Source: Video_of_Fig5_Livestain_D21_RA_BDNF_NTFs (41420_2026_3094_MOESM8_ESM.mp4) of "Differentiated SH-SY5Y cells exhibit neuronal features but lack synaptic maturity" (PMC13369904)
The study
The authors differentiate the human neuroblastoma line SH-SY5Y with several protocols and use imaging, electron microscopy and electrophysiology to assess how well the cells serve as a neuronal model for synapse research.

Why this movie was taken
It is a live vesicle recycling assay on cells at day 21 of differentiation with retinoic acid and BDNF plus added neurotrophic factors (GDNF, CNTF, IGF-1, given from day 14). The membrane dye AM4-64 was taken up by endocytosis during an earlier high-potassium stimulation (70 mM KCl), and dye not internalised was quenched. Cells were then stimulated with high potassium again while imaged on a confocal microscope with a wide-open pinhole, one image every 2 s for about 3 min by the methods; the file has 81 frames. Single panel, single dye channel, apparently in false colour from dark blue (low) to green, yellow and white (high). No clock or scale bar is seen in the first and last frames; whether frame 1 precedes the potassium is not stated.

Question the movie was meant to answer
What happens to the dye-labelled puncta during high-potassium stimulation?

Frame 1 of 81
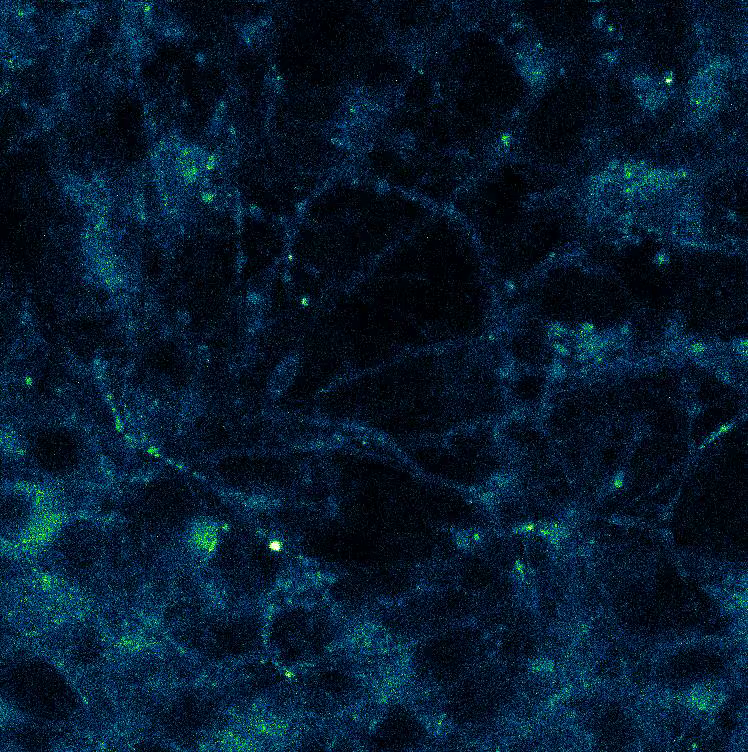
The differentiated SH-SY5Y cells form a mesh of cell bodies and thin, crossing neurites, and the experiment asks whether those neurites can release vesicles on demand as presynaptic terminals do. In neurons, high potassium depolarises the membrane, voltage-gated calcium channels open, and calcium drives SNARE-mediated fusion; the membrane is then retrieved by endocytosis. AM4-64, which fluoresces when inserted in membrane, was trapped by that retrieval during the earlier stimulation. If a labelled compartment now fuses with the surface, its dye should wash away and its punctum should dim within seconds to minutes; endosomes or lysosomes that took up dye should largely keep it.

At this point the cells still hold their dye. One neurite carries a row of labelled spots along its length, as expected of vesicle clusters in varicosities, though transport endosomes could look similar. Cell bodies hold broader, grainy label, probably endosomal and lysosomal, with dark areas that may be nuclei or cell-free gaps. A single, very intense spot beside a neurite could be a large endosome or a dye aggregate. Faint label outlines many other neurites, probably residual surface dye plus out-of-focus light admitted by the open pinhole. This frame serves as the reference, but potassium may already be present, so it is not a certain resting baseline.

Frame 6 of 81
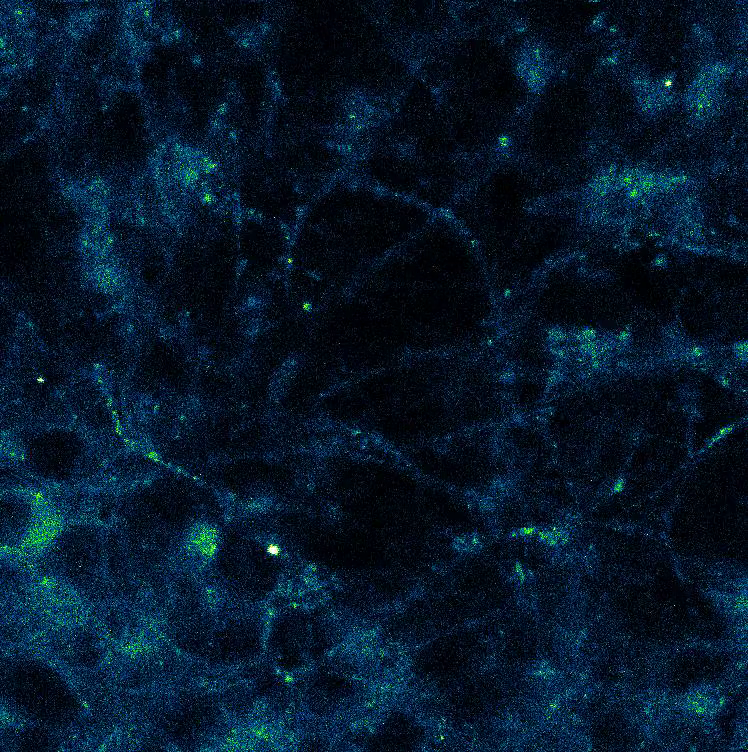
The labelled compartments have largely kept their dye over these first 10 s or so, so no clear wave of vesicle release shows yet. The beaded neurite still carries its row of spots, and the cell bodies and the very intense spot hold their label much as before. In hippocampal boutons, high potassium unloads such dyes with a time constant of roughly 15 s (PMC3824072). Retention here could mean that the potassium has not arrived, that fusion is slow or sparse, or that much of the dye sits in endosomes that do not readily fuse.

Total label does fall by about a tenth, but most of this comes in the first few seconds and from the faint label on neurites and between cells, while the brightest cell bodies hardly change. That suits loosely held surface dye, bleaching or settling focus better than vesicle fusion, and the whole network is sliding slowly and steadily meanwhile.

One isolated spot fades, then returns brighter and slightly displaced. That reversal argues against exocytosis, since dye lost to the medium would not come back; it is probably a mobile endosome or loose particle passing through focus.

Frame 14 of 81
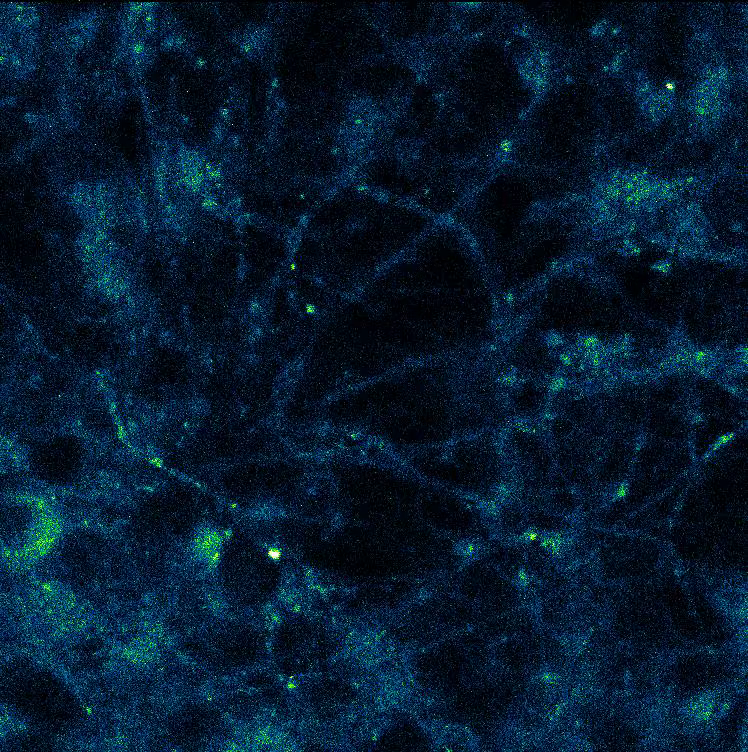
The cells keep their dye until about 24 s, then the whole network shifts within one 2 s interval. Cell bodies, neurites and bright spots all move slightly the same way, and many faint neurites and cell bodies become clearer together. Neurites do not grow or pull back this fast and in unison, so this is probably a mechanical or focus disturbance, perhaps from adding the potassium solution. If so, most of the earlier retention was a pre-stimulus baseline, and release would be expected only from here on. Osmotic or depolarisation-driven swelling is less likely to be so abrupt.

The beaded neurite and the very intense spot stay labelled, so vesicle fusion has not visibly emptied them. Gains in brightness cannot be read as new uptake while the focal plane is changing. The central bundle's recovery favours focus over dye loss for its earlier dimming. The isolated spot that flickered before is now absent, which again fits a loose or mobile particle.

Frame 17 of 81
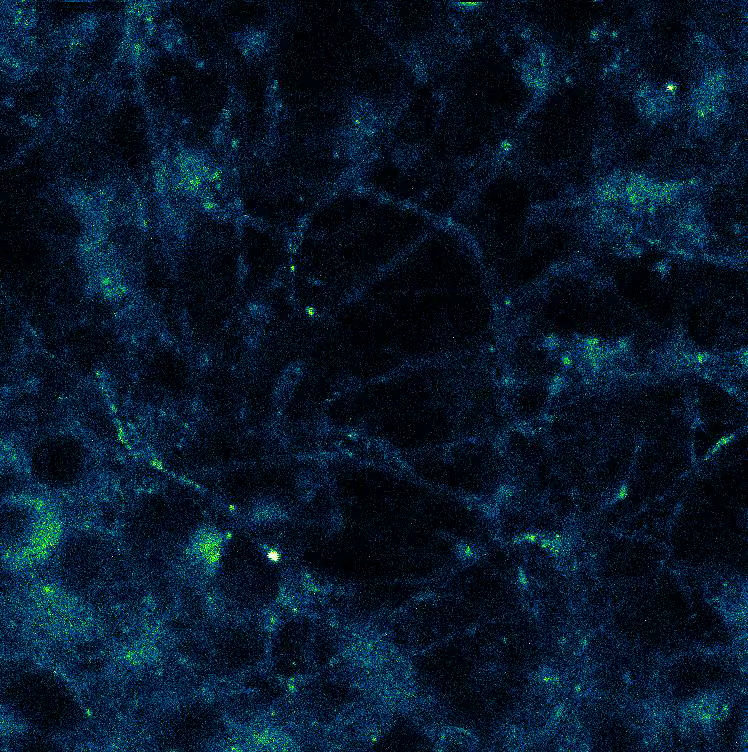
The cells still hold most of their internalised dye over these 6 s, so potassium-driven fusion, if it has begun, has not emptied the main labelled compartments. The beaded neurite keeps its row of spots, and the very intense spot and the grainy label in the cell bodies persist. The network has largely settled after its jolt, which suits a brief mechanical disturbance better than continuing swelling or contraction.

Faint label along several neurites and between cells weakens, while brighter structures nearby stay lit. This could be loss of loosely held surface dye, but the same label gained brightness at the jolt, so settling focus is at least as likely. A few small puncta also dim, too few and too briefly to count as release. At one neurite junction, a compact spot lengthens into a curved streak beside its grainy patch; this is probably a refocused varicosity or shifting endosomes, since exocytosis should dim the dye rather than stretch it along the neurite.

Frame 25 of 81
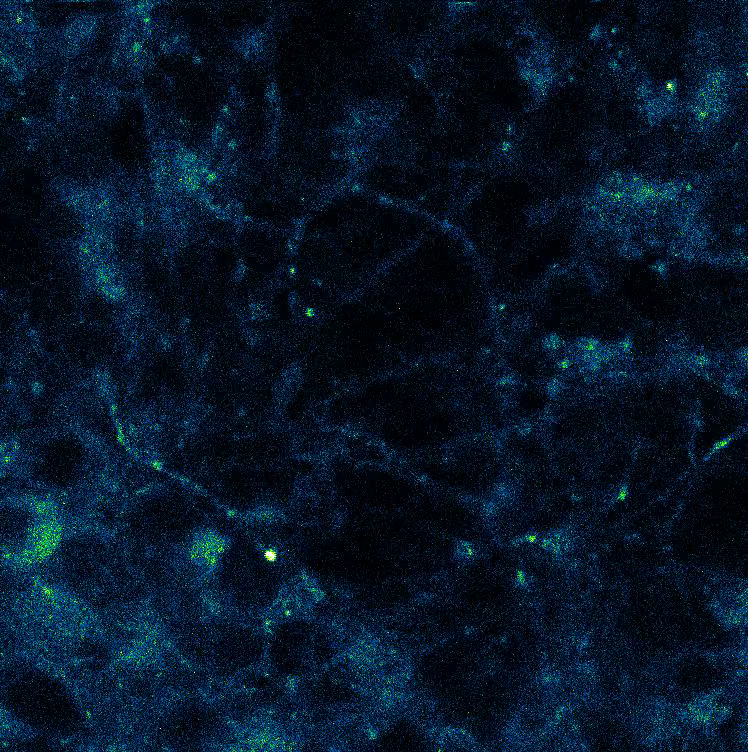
The whole culture now dims gradually and modestly, which is what a small, slow release would look like, though not only that. Between about 32 and 48 s, from just after the jolt, total label falls by roughly a tenth and the puncta together lose about a fifth of their brightness, ending below their pre-jolt level. If the jolt marked potassium, this is the first loss with suitable timing. Cell bodies dim nearly as much as neurites, however, so bleaching or a focal plane still settling could explain much of it; selective emptying of neurite vesicles should have spared the cell bodies.

On the beaded neurite, the streak and the middle varicosity keep their dye, while the smaller beads beyond the middle lose about a third. The end spot, beside the elongated patch, dims by 40 s but is bright again by 44 s. Dye lost to the medium could not return, so movement or focus explains that site. A small punctum against a nearby cell body fades by about 44 s, but it had only come into view with the jolt, so it too fits focus. The isolated spot reappears and flickers at its old site, as a loose particle or mobile endosome might. The very intense spot persists, but since the jolt it has crept toward the middle varicosity.

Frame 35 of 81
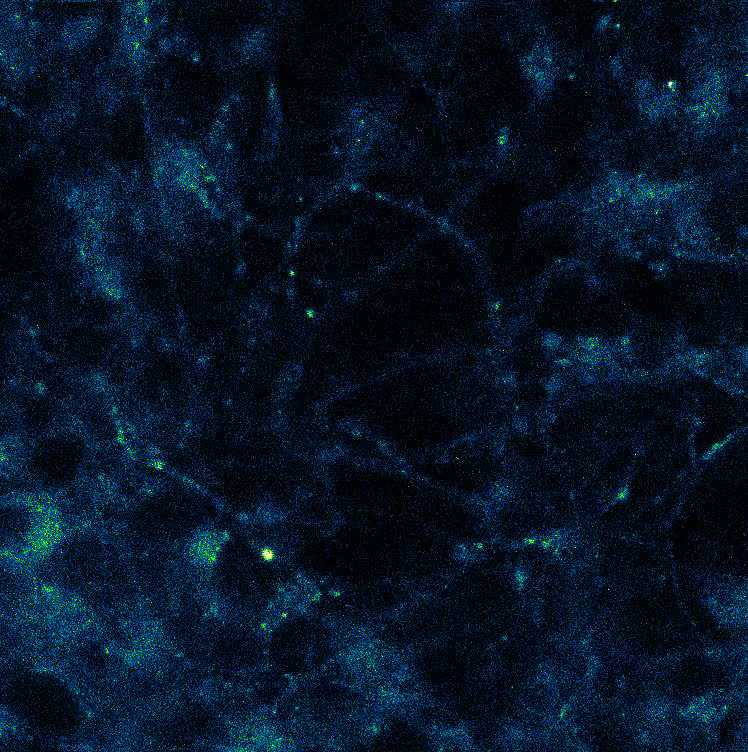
The culture's gradual dimming now slows: total label falls only slightly between about 48 and 68 s, and the puncta together lose little more. A releasable pool running out would slow like this, since hippocampal boutons unload in tens of seconds, but so would a focal plane coming to rest. Constant bleaching alone would not be expected to level off so soon.

The beaded neurite loses no further varicosity convincingly. Its streak and middle varicosity hold their label, and the smaller beads between the middle and the end stay dim. The end spot is bright at 52 s, jumps along toward the elongated patch by 54 s, and fades there by about 64 s, leaving faint label at the patch's edge by 68 s. A labelled organelle moving into the patch or out of focus fits that path better than a varicosity emptying in place, although fusion after the move is not excluded.

Elsewhere, labelled compartments mostly rearrange. Puncta in the grainy patch below the very intense spot change position, and the streak at the neurite junction now looks like separate spots. This suggests moving endosomes or refocused varicosities, since fusion should remove dye rather than redistribute it. The very intense spot keeps its label and continues to creep.

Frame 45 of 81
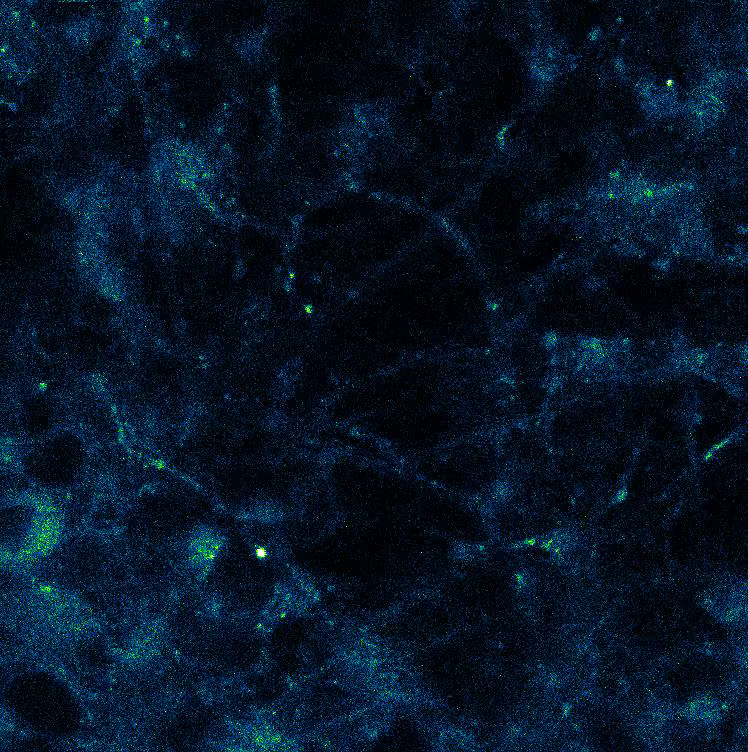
The cells lose very little more dye between about 68 and 88 s, so the earlier dimming has nearly levelled off with most label still inside. The beaded neurite's streak and middle varicosity stay lit, and no compact spot yet stands out at its end, where only faint label lies along the elongated patch. The persisting varicosities may hold vesicles that are not ready to fuse, or endosomes outside the recycling pool, and potassium does not appear to be draining the network as a whole. Small puncta at the outer edge of the grainy patch fade by 88 s and are candidates for release, although movement or focus could also hide them. On a descending limb of the arching neurite the puncta persist, and a second one becomes clear next to the first, which fusion cannot do.

The very intense spot, which has been creeping since about the first jolt, takes a larger step sideways between about 78 and 84 s. It keeps its label and gains on the beaded neurite, which shifts less. It is therefore probably a moving endosome, a loose aggregate or part of a sliding cell, not an emptying terminal. An isolated spot flickers in and out again, and the junction label regains its streak form, both fitting motion or focus more than dye release.

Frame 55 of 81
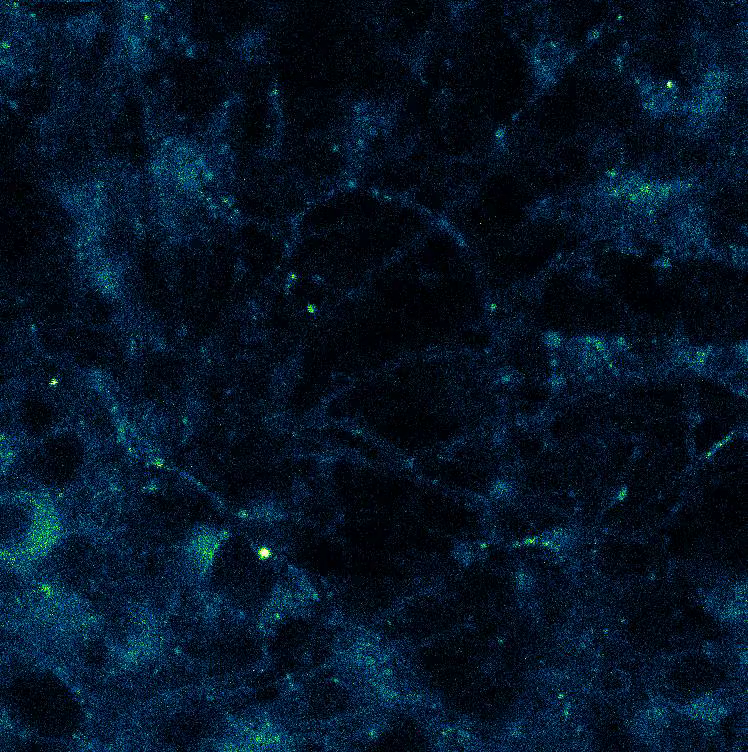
The cells lose little more dye between about 88 and 108 s; mostly, labelled compartments move or rearrange. On the beaded neurite, the middle varicosity stays lit throughout, so its vesicles are either not fusing or its dye lies in endosomes outside the recycling pool. A spot becomes clear from about 102 s where this neurite meets the elongated patch, just where the earlier end spot had moved before it faded. Fused vesicles cannot regain washed-off dye, so this is either an arriving endosome or the same spot returning to focus, and it makes release from that site unlikely.

Puncta in the grainy patch below the very intense spot shift and change in number, and an isolated spot that had stayed put jumps sideways after about 102 s; both fit mobile endosomes or loose particles. The labelled streak on the cell beside the arching neurite breaks into fainter spots. Slow fusion could do that, but so could drifting focus, since a thin beaded neurite elsewhere becomes clearer. The cell bodies keep their label.

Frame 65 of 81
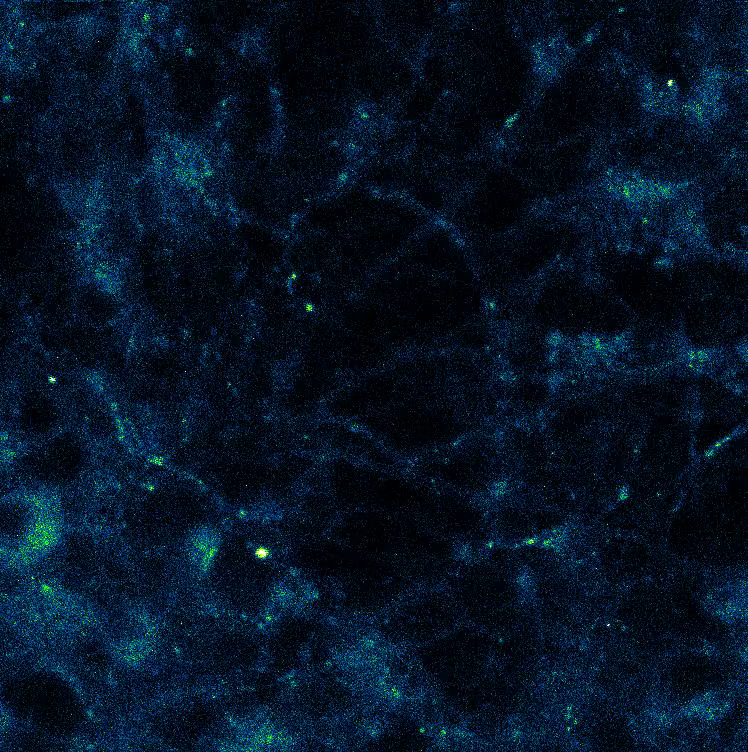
The labelled compartments keep their dye between about 108 and 128 s, and total label does not measurably change, so roughly 100 s after the jolt (the possible potassium addition) the network still has not emptied. The beaded neurite's middle varicosity stays lit, and the spot that appeared where it meets the elongated patch persists apart from brief dimming, which again speaks against lasting unloading there. The dye that remains is probably in endosomes or vesicles outside the releasable pool.

One punctum at the tip of the cell body beside the very intense spot fades from about 112 s and is gone by 118 s. A punctum at this tip has come and gone several times since the start, so movement or focus is more likely than fusion. Just below the middle varicosity, in contrast, a punctum brightens steadily until about 120 s and stays bright, as an arriving or refocused endosome would. Elsewhere, transport also looks more likely than release: on a thin neurite far from the beaded one, a labelled spot shifts a short way along the process by about 118 s, then stays there and looks elongated. Puncta in the grainy patch also regroup near its lower edge, as moving endosomes might.

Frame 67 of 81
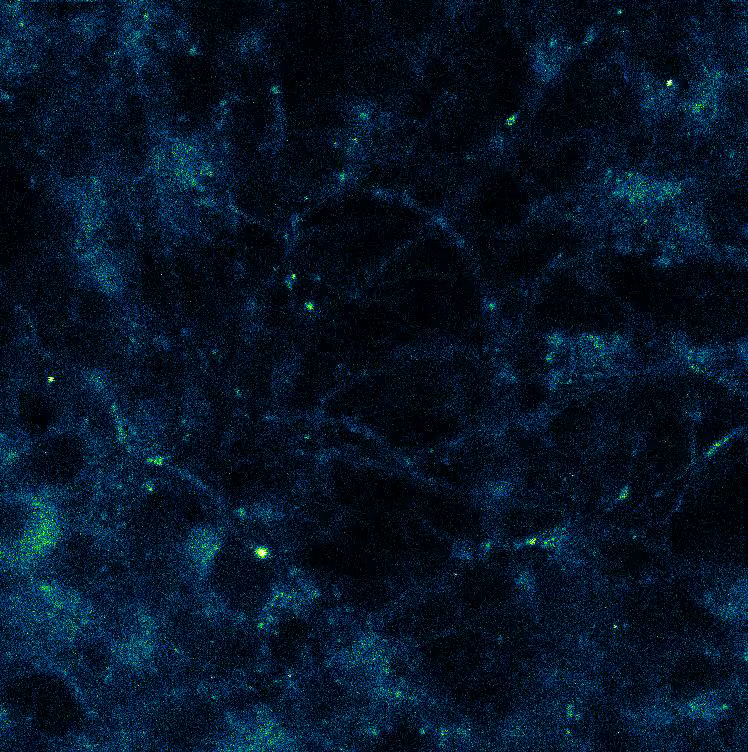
The labelled compartments keep their dye over these 4 s, and the change is mainly in how the network is focused. Between about 130 and 132 s, several thin neurites in the central bundle and across the arch become clearer, while label in some cell bodies, including the one beside the very intense spot, becomes weaker or more diffuse. Dye released by fusion could spread along neurite membranes and outline them, but then the puncta should empty. Instead, the beaded neurite's middle varicosity, the spot where it meets the elongated patch and the very intense spot all persist. A small focus shift toward the neurites is therefore more likely, and the cell bodies' dimming should not be read as release.

Puncta in the grainy patch line up into a curved row, and an elongated spot on a distant thin neurite becomes compact. Refocusing could explain both, so shape changes like these are weak evidence for endosome transport.

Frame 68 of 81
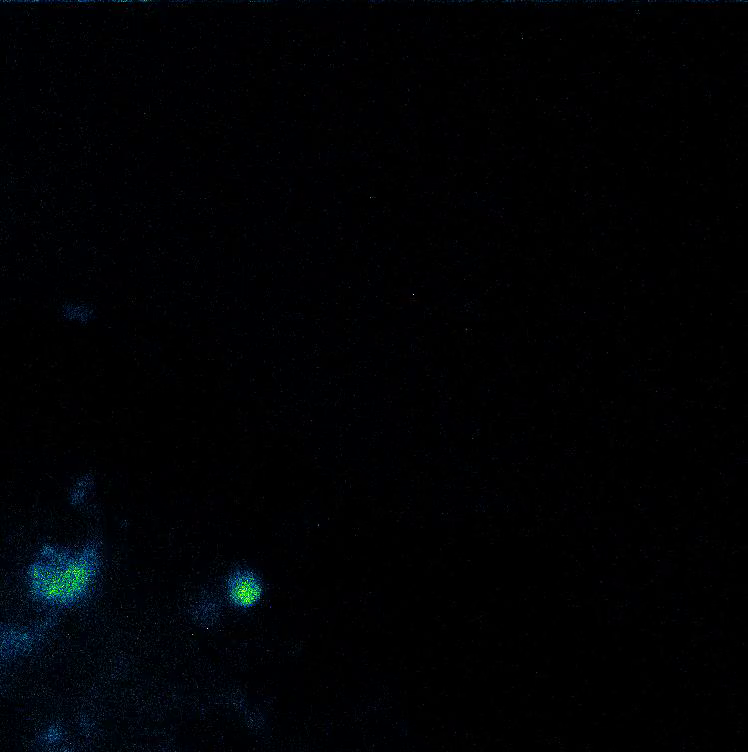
The cells have almost certainly not released all their dye at once; the focal plane has probably jumped away from most of the network. Between about 132 and 134 s, neurites, varicosities and nearly all cell-body label vanish together. Potassium-driven fusion would be slower and varied between varicosities, and would not also strip the endosomal dye from cell bodies.

What remains is a broad, blurred cell body and a smooth disc near where the very intense spot lay, each displaced by a different amount. The disc could be that spot defocused, or another object higher or lower in the culture. Solution addition could have moved the dish, or flow could have lifted cells off; if the network reappears, focus is the better answer.

This larger disturbance could also accompany a solution change, but the 24 s jolt remains the better candidate for potassium. Two of the study's three companion recordings also brighten abruptly at about 18-24 s and dim soon after, and this culture dimmed modestly after its own early jolt. All three companions are disturbed again near their ends, so a later handling step is likely. None of these recordings marks the addition.

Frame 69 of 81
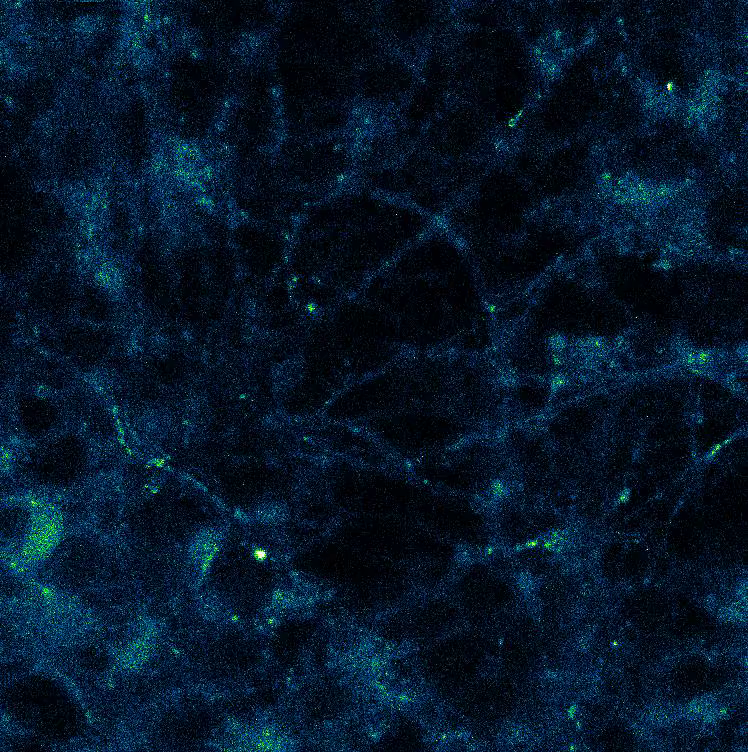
The cells had kept their dye all along: within one 2 s interval, by about 136 s, the neurites, puncta and grainy cell-body label are back together. Dye lost through vesicle fusion is diluted into the medium, and endocytosis could not refill the same compartments across the network this fast. The blackout was therefore a brief focal or mechanical displacement, and the return of the mesh rules out the wholesale detachment by flow that I had considered.

The very intense spot is compact again, so the smooth disc was probably that spot defocused. The neurite running toward it still carries a labelled streak and a cluster of puncta, with fainter label on the stretch nearest the spot. That fainter stretch alone cannot be called release, because the cells may not have returned to exactly the same focal plane.

The network comes back slightly brighter than just before the blackout, with thin neurites clearer, much as it did at the first jolt. New uptake could not restore dye from a quenched or washed medium, so this too is focus. If a second solution arrived here, only the remaining 24 s or so can show its effect.

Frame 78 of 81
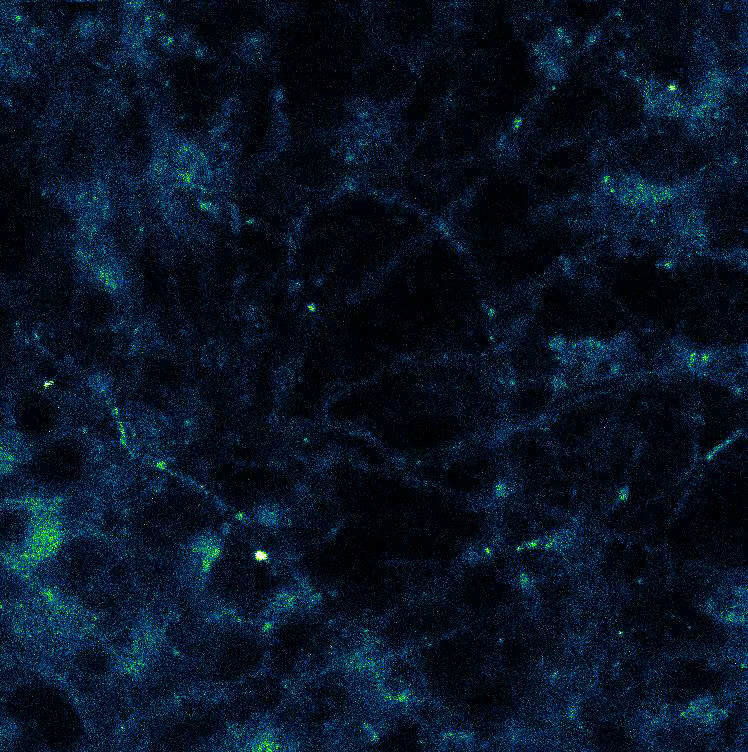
The cells still hold most of their dye 18 s after the network came back into view. Total label falls again over these seconds, but for the first 10 s this only undoes the brightening that followed the blackout, as it did after the first jolt; settling focus explains that better than a new, rapid network-wide release. The beaded neurite keeps its labelled streak and middle varicosity, and the cell bodies and very intense spot stay lit.

Just below the middle varicosity, a punctum weakens over several seconds from about 146 s, a speed that would suit fusion of a few vesicles, but movement could also explain it. Other changes are too abrupt. Between 152 and 154 s the whole network twitches sideways, and in that single interval puncta along one descending limb of the arching neurite nearly vanish while a compact spot sharpens where the beaded neurite meets the elongated patch. Loss and gain arriving together with a shift of the field point to focus, so neither reports exocytosis or uptake. The sharpened spot also shows that the stretch there had not lost all its dye.

Another spot appears near a cell body by 142 s and persists, probably an endosome or loose particle entering focus, since fusion cannot add dye.

